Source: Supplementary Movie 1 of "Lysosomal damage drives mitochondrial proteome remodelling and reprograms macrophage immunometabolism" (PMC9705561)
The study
The authors use macrophages grown from human induced pluripotent stem cells (iPSDM) to ask whether limited leakage from damaged lysosomes affects nearby organelles, in particular mitochondria. They use a chemical (LLOMe), silica crystals or Mycobacterium tuberculosis to damage lysosomes.

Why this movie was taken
It belongs to a set looking at how lysosomes and mitochondria behave near each other in live iPSDM. The cells are untransfected and no damaging agent is mentioned for this movie. Magenta is iABP, a probe for cathepsin (lysosomal protease) activity, used to mark lysosomes; green is MitoTracker Green, marking mitochondria. Single panel, live super-resolution (iSIM) imaging. The yellow circle marks the region the authors chose to follow, around a lysosome they class as small; a companion movie follows a large one. One frame every 20 s, 20 frames, so a little over 6 min; no clock is printed. Scale bar 5 µm.

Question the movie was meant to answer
How do lysosomes and mitochondria move and sit relative to each other over time, especially in the circled region?

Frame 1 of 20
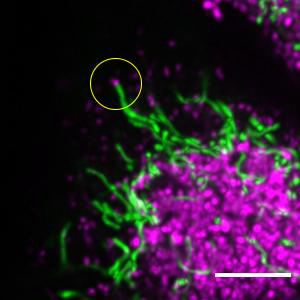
This human macrophage keeps a very large digestive compartment beside its energy-producing network. Its lysosomes, marked by iABP bound to active cathepsins, crowd the thick cell body, while small, dimmer ones are scattered through the thin margin. That fits a phagocyte geared to degrade what it engulfs, with most lysosomes gathered centrally and a few ranging outward. Mitochondria, marked by MitoTracker Green, form a dense mesh at the edge of the cell body and send long, unbroken tubules into the margin, probably along microtubules, which in other cells carry both organelles by kinesin and dynein. The tubules are not broken into fragments, so nothing here suggests mitochondrial stress.

Lysosomes and mitochondria can meet at membrane contacts, which in other cells influence mitochondrial fission and the exchange of lipids and ions. Closeness could also let leaked proteases reach a mitochondrion, the study's wider question; no damaging agent is mentioned here, so this movie probes ordinary encounters. In the circled region, a small lysosome sits right at the outer tip of a peripheral mitochondrion. They may be tethered, sharing a track, or merely passing; one frame cannot tell. Overlap in the thick cell body is weaker evidence of contact, because organelles stack there.

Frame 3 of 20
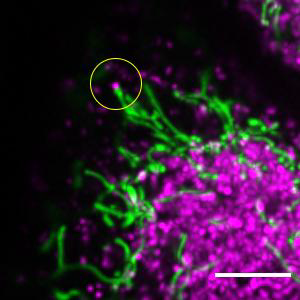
The circled lysosome and mitochondrion stay together for these 40 s, which makes a chance passing less likely. The mitochondrial tip draws back about a quarter of a micrometre toward the cell body, mostly in the first 20 s, and the lysosome shifts with it and remains at its end. Many other small lysosomes in the margin change position enough between frames that they cannot be followed with confidence. A membrane tether would explain this shared movement, but so would both organelles stalling on the same microtubule; the gap between their membranes is too small to resolve here.

A neighbouring mitochondrion reaches roughly 1.5 µm farther into the margin, faster at first and then slower. A lysosome lies at its tip at the start but is no longer there after 40 s, so not every end-on encounter survives movement of the tip. Motor-driven pulling along a microtubule is the probable cause of the extension, though part of the tubule may have risen into focus. The mitochondria thus remain mobile and tubular while one end keeps its lysosome. Deep in the cell body, lysosomes and mitochondria reshuffle too much to identify individual pairs.

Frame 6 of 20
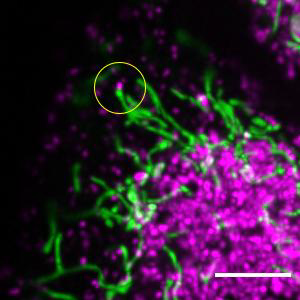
The circled lysosome and mitochondrial tip are still paired after another minute. Both drift sideways by only about a quarter of a micrometre, with the lysosome staying end-on to the tubule throughout. Longer association in a cell whose other organelles keep moving makes a tether, or anchoring on one track, more plausible, but separates neither. The tip looks slightly rounded now, with no sign of division.

This is not the only lasting pair. At the edge of the cell body, a large, bright lysosome stays beside a short mitochondrion for the whole minute and moves less than 0.3 µm.

The neighbouring mitochondrion bends its end about half a micrometre toward the circled pair, mainly in one 20 s step, then holds. Elsewhere in the margin, a thin tubule grows progressively outward from a mitochondrial branch point, probably pulled by motors. Another larger lysosome slides outward about 0.6 µm, mostly in one step, and settles between the limbs of a branched mitochondrion, so encounters can also form by lysosome movement.

Small lysosomes become more visible in the outer margin. Outward transport could explain this, but faint mitochondria appear there too, so a focus change is equally possible.

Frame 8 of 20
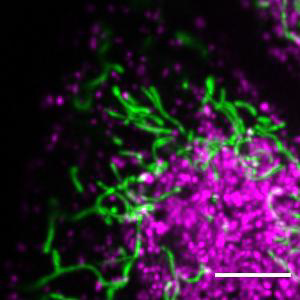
The circled lysosome probably leaves its end-on position, so the pairing looks like a reversible contact. Within one 20 s step the tip stands bare, with three lysosomes of fairly similar brightness close by: two just beyond it, the nearer about 0.4 µm from the tip, and one on its inner side beside a neighbouring branch. The nearer outer one would be the shortest move, so outward detachment is as plausible as a switch to the neighbouring branch about 0.8 µm away. In the next 20 s the outer two are no longer there and the inner one stays. The tip remains tubular and ends only about 0.3 µm from where it was, so separation brought no visible division or collapse there.

At the branched mitochondrion, the outcome differs. Within the same first step, the side limb beneath the larger lysosome breaks from the branch point while that lysosome moves about 0.7 µm back inward; 20 s later roughly 1 µm of the limb's path is empty. The branch itself stays sharp, so a division or the retraction of a thin link is likelier than focus loss. Lysosomes were present at over half of mitochondrial divisions in cultured human cells (PMC8429648), but here timing alone links the two.

The mitochondrion adjacent to the circled one draws back roughly 0.8 µm, reversing its earlier advance, so transport is bidirectional. Mitochondria in the outer margin sharpen together, which favours a focus change over new arrival.

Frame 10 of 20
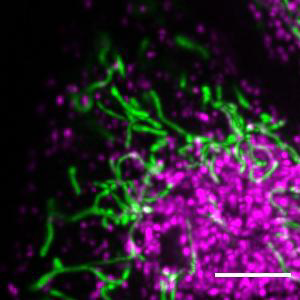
The pairing with the circled mitochondrion now looks temporary. The lysosome beside the neighbouring branch stays there for another 20 s, then its iABP signal falls by about half at almost the same place; it may have slipped out of focus or been replaced by a dimmer one, so its identity is uncertain. The circled tip hardly moves and stays tubular, so no visible damage follows. The limb that broke away earlier stays separate from its branch point.

At the edge of the cell body, the large, bright lysosome keeps its place beside its mitochondrion for another 20 s and then is gone, after at least 140 s there, as the mitochondria around it rearrange into an arch.

New encounters form meanwhile. Farther out, a hooked mitochondrion stays empty for 20 s, then appears as a near-complete ring around a lysosome. The lysosome probably moved in as the hook curled, though stacking in depth could look the same. Another lysosome settles on a nearby mitochondrial bend and remains there as the end reshapes.

From the base of the circled cluster, a thin mitochondrial tubule extends almost 2 µm inward within 20 s, nearly reaching another mitochondrion, then shortens slightly. Motor pulling would account for this speed. Nearer the cell body, a thin tubule now joins two mitochondrial branches while an older link shows a gap beside a lysosome. Fusion and fission are possible, but so is a focus change.

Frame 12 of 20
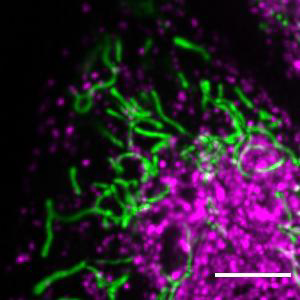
Lysosome contacts keep turning over without visible loss of the mitochondria involved. The ringed lysosome is no longer inside its mitochondrion 20 s later, yet the ring stays closed or nearly so and empty for both frames, with lysosomes just outside it. If the lysosome was truly enclosed, it was not trapped, and the mitochondrion kept the curled shape without it. In the circled cluster, the main tip hardly moves, while an adjacent tubule shortens by nearly 1 µm. The thin tubule from its base reaches the arched mitochondrion below, but whether their membranes fuse is unclear.

Farther toward the lower margin, a mitochondrion withdraws a short side branch over both steps, and a gap then opens between its thick part and a thin tubule. Fission is possible, though thinning or a focus change could look the same; no lysosome clearly marks the gap. At the cell-body edge, mitochondrial coils rearrange between frames, so motor and cytoskeletal forces probably remain active.

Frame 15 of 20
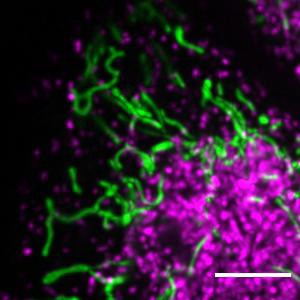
Mitochondria keep bending and reshaping without general network fragmentation, while some small lysosomes move on and others hold their place. On the straight part of the hooked mitochondrion, one small lysosome stays within about a quarter of a micrometre for the whole minute. In the circled cluster, another comes to sit at the end of the branch next to the main tip and remains there for the last 40 s. Tethering or a shared anchorage could hold either.

The peripheral ring opens into a U with a lysosome now against its outer arm, so curling is reversible here too. The outer part of the same mitochondrion buckles into a serpentine shape, mostly in the last 20 s, probably as motors or moving cytoskeleton push it against a held section.

The main circled tip barely moves and has no clear lysosome partner of its own. The thin link from its base to the arched mitochondrion becomes discontinuous; a separate tubule now appears to touch the arch.

In the lower margin, the gap suggesting fission is bridged within 20 s, so thinning or focus was likelier. The thick end then withdraws about 0.8 µm.

In the cell body, a large mitochondrial loop around many lysosomes breaks up progressively from view. Unwinding is possible, but the nearby organelle-free zone blurs too, so focus drift may contribute.

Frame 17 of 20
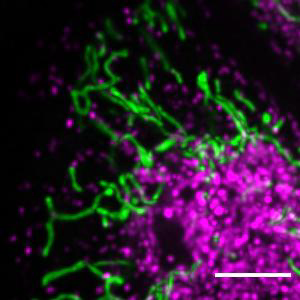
Mitochondria continue to move and reconfigure as whole tubules, with no sign of general fragmentation. In the upper margin, a bent mitochondrion straightens as it travels about 1.5 µm outward, its trailing end moving faster in the first 20 s; a microtubule motor, probably kinesin, would explain this. The serpentine mitochondrion partly straightens within 20 s, so its buckling looks like released elastic strain. Its U closes to a near-complete, empty loop again, while the lysosome on its outer arm is no longer there, so the curl does not depend on that lysosome.

Contacts of different lifetimes coexist. The small lysosome on the straight part of this same mitochondrion keeps its place, and so does the one at the branch end beside the circled tip. A lysosome now sits at the tip of an isolated peripheral mitochondrion, a new encounter.

Near the circled cluster, the separate tubule becomes continuous with the arch during the last 20 s, while the arch's other limb fades to a faint remnant. Fusion with limb withdrawal is possible, but so are overlap and focus change.

In the cell body, short mitochondrial segments vanish as the organelle-free zone becomes clearer, again consistent with focus drift.

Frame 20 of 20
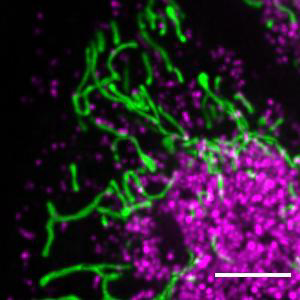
The network ends the recording tubular and still moving, with some lysosome contacts dissolving and one persisting. The lysosome at the tip of the isolated peripheral mitochondrion is gone by the end, and the tubule keeps its length. The one on the straight part of the hooked mitochondrion stays for 20 s more and has then left, after at least 120 s there. In the lower margin, another lysosome no longer sits on the mitochondrial branch, which remains joined. By contrast, the lysosome at the branch end beside the circled tip is still there, at least 140 s after it settled, and has shifted about 0.3 µm outward with that branch.

Farther out, the hooked mitochondrion straightens, its end moving about 1.5 µm outward within 20 s, then bends into an arc in the next 20 s. Motor pulling followed by elastic recoil would explain this.

Below the circled cluster, the arch's faded limb returns, so focus change is likelier than the limb withdrawal I suggested earlier. At the cell-body edge, a thick mitochondrial knob becomes a thin zigzag in the last 20 s, probably a fold opening. Segments appear among central lysosomes, but focus shifts there too.

Overall, the circled pairing lasted at least 100 s, close to the mean of about 88 s for such contacts in human neurons (PMC7985376), which favours a temporary contact. The limb that broke beside a lysosome never rejoins its branch point, a single possible contact-linked division in a network that otherwise stays whole.

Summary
This macrophage keeps most of its lysosomes, marked by iABP bound to active cathepsins, in the thick cell body. Tubular mitochondria extend into the margin, where smaller lysosomes range among them. Both move in and out, probably on microtubules through kinesin and dynein.

From 0 to 100 s, the circled lysosome stayed at the tip of one mitochondrion, and the two shifted together by about a quarter of a micrometre. By 120 s the tip was bare; the lysosome had probably detached outward or moved to a neighbouring branch, and its identity is lost after that. The tip remained tubular and moved little.

Elsewhere, mitochondria extended, withdrew and buckled. At 120 s, a side limb broke from its branch point beneath a larger lysosome, as that lysosome moved back inward, and never rejoined. Another mitochondrion curled around a lysosome at 180 s, was empty by 200 s, then opened and reclosed by 320 s. Other apparent breaks and joins stayed ambiguous, and one gap was bridged again. At 380 s the network was still tubular, with more mitochondria visible in the outer margin, partly because focus changed.

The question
The movie answers partly. Lysosomes meet mitochondria at tips, bends and sides, and these contacts last very different times. Some end within tens of seconds. Others last two minutes or so: at least 100 s for the circled pair (frames 1–6), about 140 s for a large lysosome at the cell-body edge (frames 2–9), at least 120 s for one on a tubule's side (frames 12–18), and at least 140 s for one at a branch end, still present when recording stops (frames 13–20). Durations of this order fit the mean of about 88 s reported in human neurons (PMC7985376). Mitochondria generally kept their form afterwards; the one probable division beside a lysosome (frames 6–8) is too few to show cause.

Shared movement is compatible with tethering, but membrane contact cannot be resolved. The 20 s interval makes moving small lysosomes hard to identify, so the lasting pairs are the easiest to follow, and stacking hides pairs in the cell body. Leakage was not measured, and one cell cannot show whether small lysosomes behave differently from large ones.

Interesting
First, a short isolated mitochondrion in the cell margin hardly moves from frame 6 to frame 20 while neighbours travel micrometres. It may be anchored to actin or ER, or lack active motors. I am confident it is still, but not why. Imaging ER and microtubules, then disrupting actin, would test this.

Second, a mitochondrial limb breaks just where a lysosome had lodged, between frames 6 and 7. Lysosomes were present at over half of mitochondrial divisions in cultured human cells (PMC8429648), so the contact may have helped, or a thin link may simply have pulled apart. I am fairly sure it separated, unsure the lysosome mattered. Faster imaging with labelled Drp1 and ER would test this.

Third, the peripheral curl persists as a ring or U from frame 10 to frame 20, although its lysosome leaves early. Cytoskeletal compression or membrane anchoring may hold the bend. I am fairly sure it outlasts the lysosome, less sure of true enclosure. Fast volumetric imaging with labelled microtubules, plus acute nocodazole, would test both.

